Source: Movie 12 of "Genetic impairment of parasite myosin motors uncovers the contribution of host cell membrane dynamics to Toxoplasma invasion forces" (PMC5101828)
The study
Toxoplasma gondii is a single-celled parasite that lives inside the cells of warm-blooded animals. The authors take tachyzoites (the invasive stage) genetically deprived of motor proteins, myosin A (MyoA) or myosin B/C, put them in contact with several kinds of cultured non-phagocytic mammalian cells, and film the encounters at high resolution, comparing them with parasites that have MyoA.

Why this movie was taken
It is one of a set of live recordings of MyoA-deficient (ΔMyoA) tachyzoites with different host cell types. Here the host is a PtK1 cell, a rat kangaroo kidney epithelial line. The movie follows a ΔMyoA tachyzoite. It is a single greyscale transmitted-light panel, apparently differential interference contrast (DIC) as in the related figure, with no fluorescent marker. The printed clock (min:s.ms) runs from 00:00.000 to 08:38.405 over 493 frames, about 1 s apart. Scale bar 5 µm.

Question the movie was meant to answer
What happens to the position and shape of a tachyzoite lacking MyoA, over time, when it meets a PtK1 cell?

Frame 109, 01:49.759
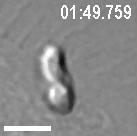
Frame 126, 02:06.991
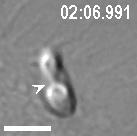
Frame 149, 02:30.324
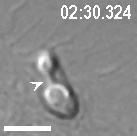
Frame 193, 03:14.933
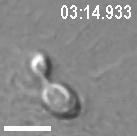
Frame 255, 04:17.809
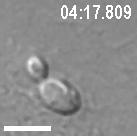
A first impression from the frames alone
The stalk re-expands from the lobe side while the bulb hardly shrinks, suggesting two separate zones of compression. Seen: by 02:22-03:15 the neck is a slender stalk about 1.2 µm long. From 03:33 to 04:01 the lobe side broadens up into the stalk, leaving one short notch at the bulb's base, while the bulb stays about 2.5 µm long. Established: a junction is expected to be a narrow ring with re-expansion beyond it. Inference: the ring may already have sat at the bulb's base while a second host grip, or slow elastic recovery of the cortex, held the stalk narrow behind it. Release of that grip does not restart passage of the bulb, so the ring or the bulb's contents may be the limiting step.

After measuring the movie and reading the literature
Parasite's stretched waist shortens before entry finishes
In one filmed motor-less Toxoplasma parasite, squeezed into a dumbbell while entering a cell, the long thin stalk between its two halves is lost over about a minute, apparently because the halves draw together and not clearly because the stalk swells, about a minute before entry appears to finish.

The tests that would settle cause (junction marker, host membrane label, z stacks) cannot be run on this single DIC movie. What follows is geometry from one parasite.

A tachyzoite lacking its main motor is squeezed into a dumbbell as it enters a PtK1 cell. The first reader saw the stalk fill in from one side and proposed two zones of compression.

The stalk is real. Until about 3:15 it is roughly 1 µm long and near the resolution limit in width. By 4:15-4:30 it is a short notch. At a fixed point on the lobe side, width rises from about 1.0 to 1.5 µm by 4:17, mostly after 4:01, later than stated.

Two parts of the reading fail. First, polarity is probably reversed. The lower bulb begins as a faint cap and grows as the upper part shrinks; the upper lobe disappears last. The bulb is therefore most likely already inside, not waiting to pass. This is inferred from shape, contrast and the authors' TJ arrowheads. Second, passage does not stay blocked: entry appears complete by about 5:20.

The form of the loss also differs. In arrowhead-free frames 198 to 254, lobe tip to bulb rim falls from 3.66 to 3.12 µm, matching the loss of stalk, while lobe length stays about 2.2 µm (interpolated). Tracking image patches shows lobe and bulb rim drawing 0.4-0.5 µm closer. Slow uptake of the stalk is the simplest account, but evidence goes against it too: bulb lengthening is small and absent on one fixed line, one script gives a changing lobe length outside frames 193-225 (attributed to contamination), and lobe contrast falls, so tilt is not excluded.

A second grip keeps one hint: a line bridging lobe and bulb on one side is nearly gone by about frame 183, before the stalk goes. It could be a host sheath, and other movies and figures show host actin and membrane around the extracellular part, but here it is unidentified.

Movie 13 shows, by eye, a comparable stalk that shortens in a parasite that fails to enter, so stalk loss need not lead to entry. It was 1 of 4 other movies.

The paper prints this sequence in Fig. 6b and names the extreme constriction. Later work reports stalling of myoA KO parasites about when the nucleus reaches the junction. What remains is a small kinematic detail of a known event.

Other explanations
1. Tilt or defocus foreshortens the stalk (about 28%). FOR: projected distances, sideways lobe motion, falling lobe contrast, bulb length nearly flat. AGAINST: lobe width constant (1.61-1.71 µm), lobe length constant, background texture steady. Not excluded. 
2. True re-expansion by release of a second host grip or elastic recovery (about 22%). FOR: width at a fixed point rises; a membrane-like line bridging lobe and bulb on the right is clear at frames 126-169 and nearly gone by about 183, before the stalk is lost (dark-line depth -44 to about -20); the paper shows host sheaths over the body. AGAINST: a lobe moving into the stalk's place gives the same widening; no gain in lobe length or width; the line is one-sided, unidentified, and its depth partly reflects the lobe's shadow (depth even rises again to -27 at frame 199). 
3. Rear contents draining through the ring without shape change (about 5%). A rough outer-volume proxy is 3.2-3.8 µm3 at frames 145-273 with no steady fall, but is contaminated by the bulb rim. The same flat proxy does not help the uptake reading either.

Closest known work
Nearest: PMC6893294 (opened, passages): myoA KO parasites stall up to 8 min mid-entry, about when the nucleus reaches the junction, then continue; the nucleus is proposed as limiting. Same: slow phase with a constricted body, and the idea that contents limit passage. Left as new here: only the shortening of a long stalk, in one parasite. 
PMC5101828 (opened): same movie; extreme TJ constriction and host sheaths, no neck dynamics in the passages read. 
PMC4316648 (opened, passages): body constriction marks the junction; no stalk dynamics in what was returned. 
PMC4184798 and PMC10721198 (abstracts only): membrane-wrapping models for malaria merozoites.

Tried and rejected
Checks: identical values for all thresholds because the local-minimum search locked onto the lobe's inner crescent; rejected. A check: bulb rim and possibly the arrowhead contaminate frames before 193, and the bulb rim those after 225; used only at 193-225 for lengths. A check: separations of 1.8-2.1 µm near the bulb pick up its own rim. A check: stalk widths under the arrowhead (about frames 126-190, and 268-275) are not relied on. A check: fixed lines at 35-40 degrees hit the wrong edge before frame 193. Movie 13 was not quantified.

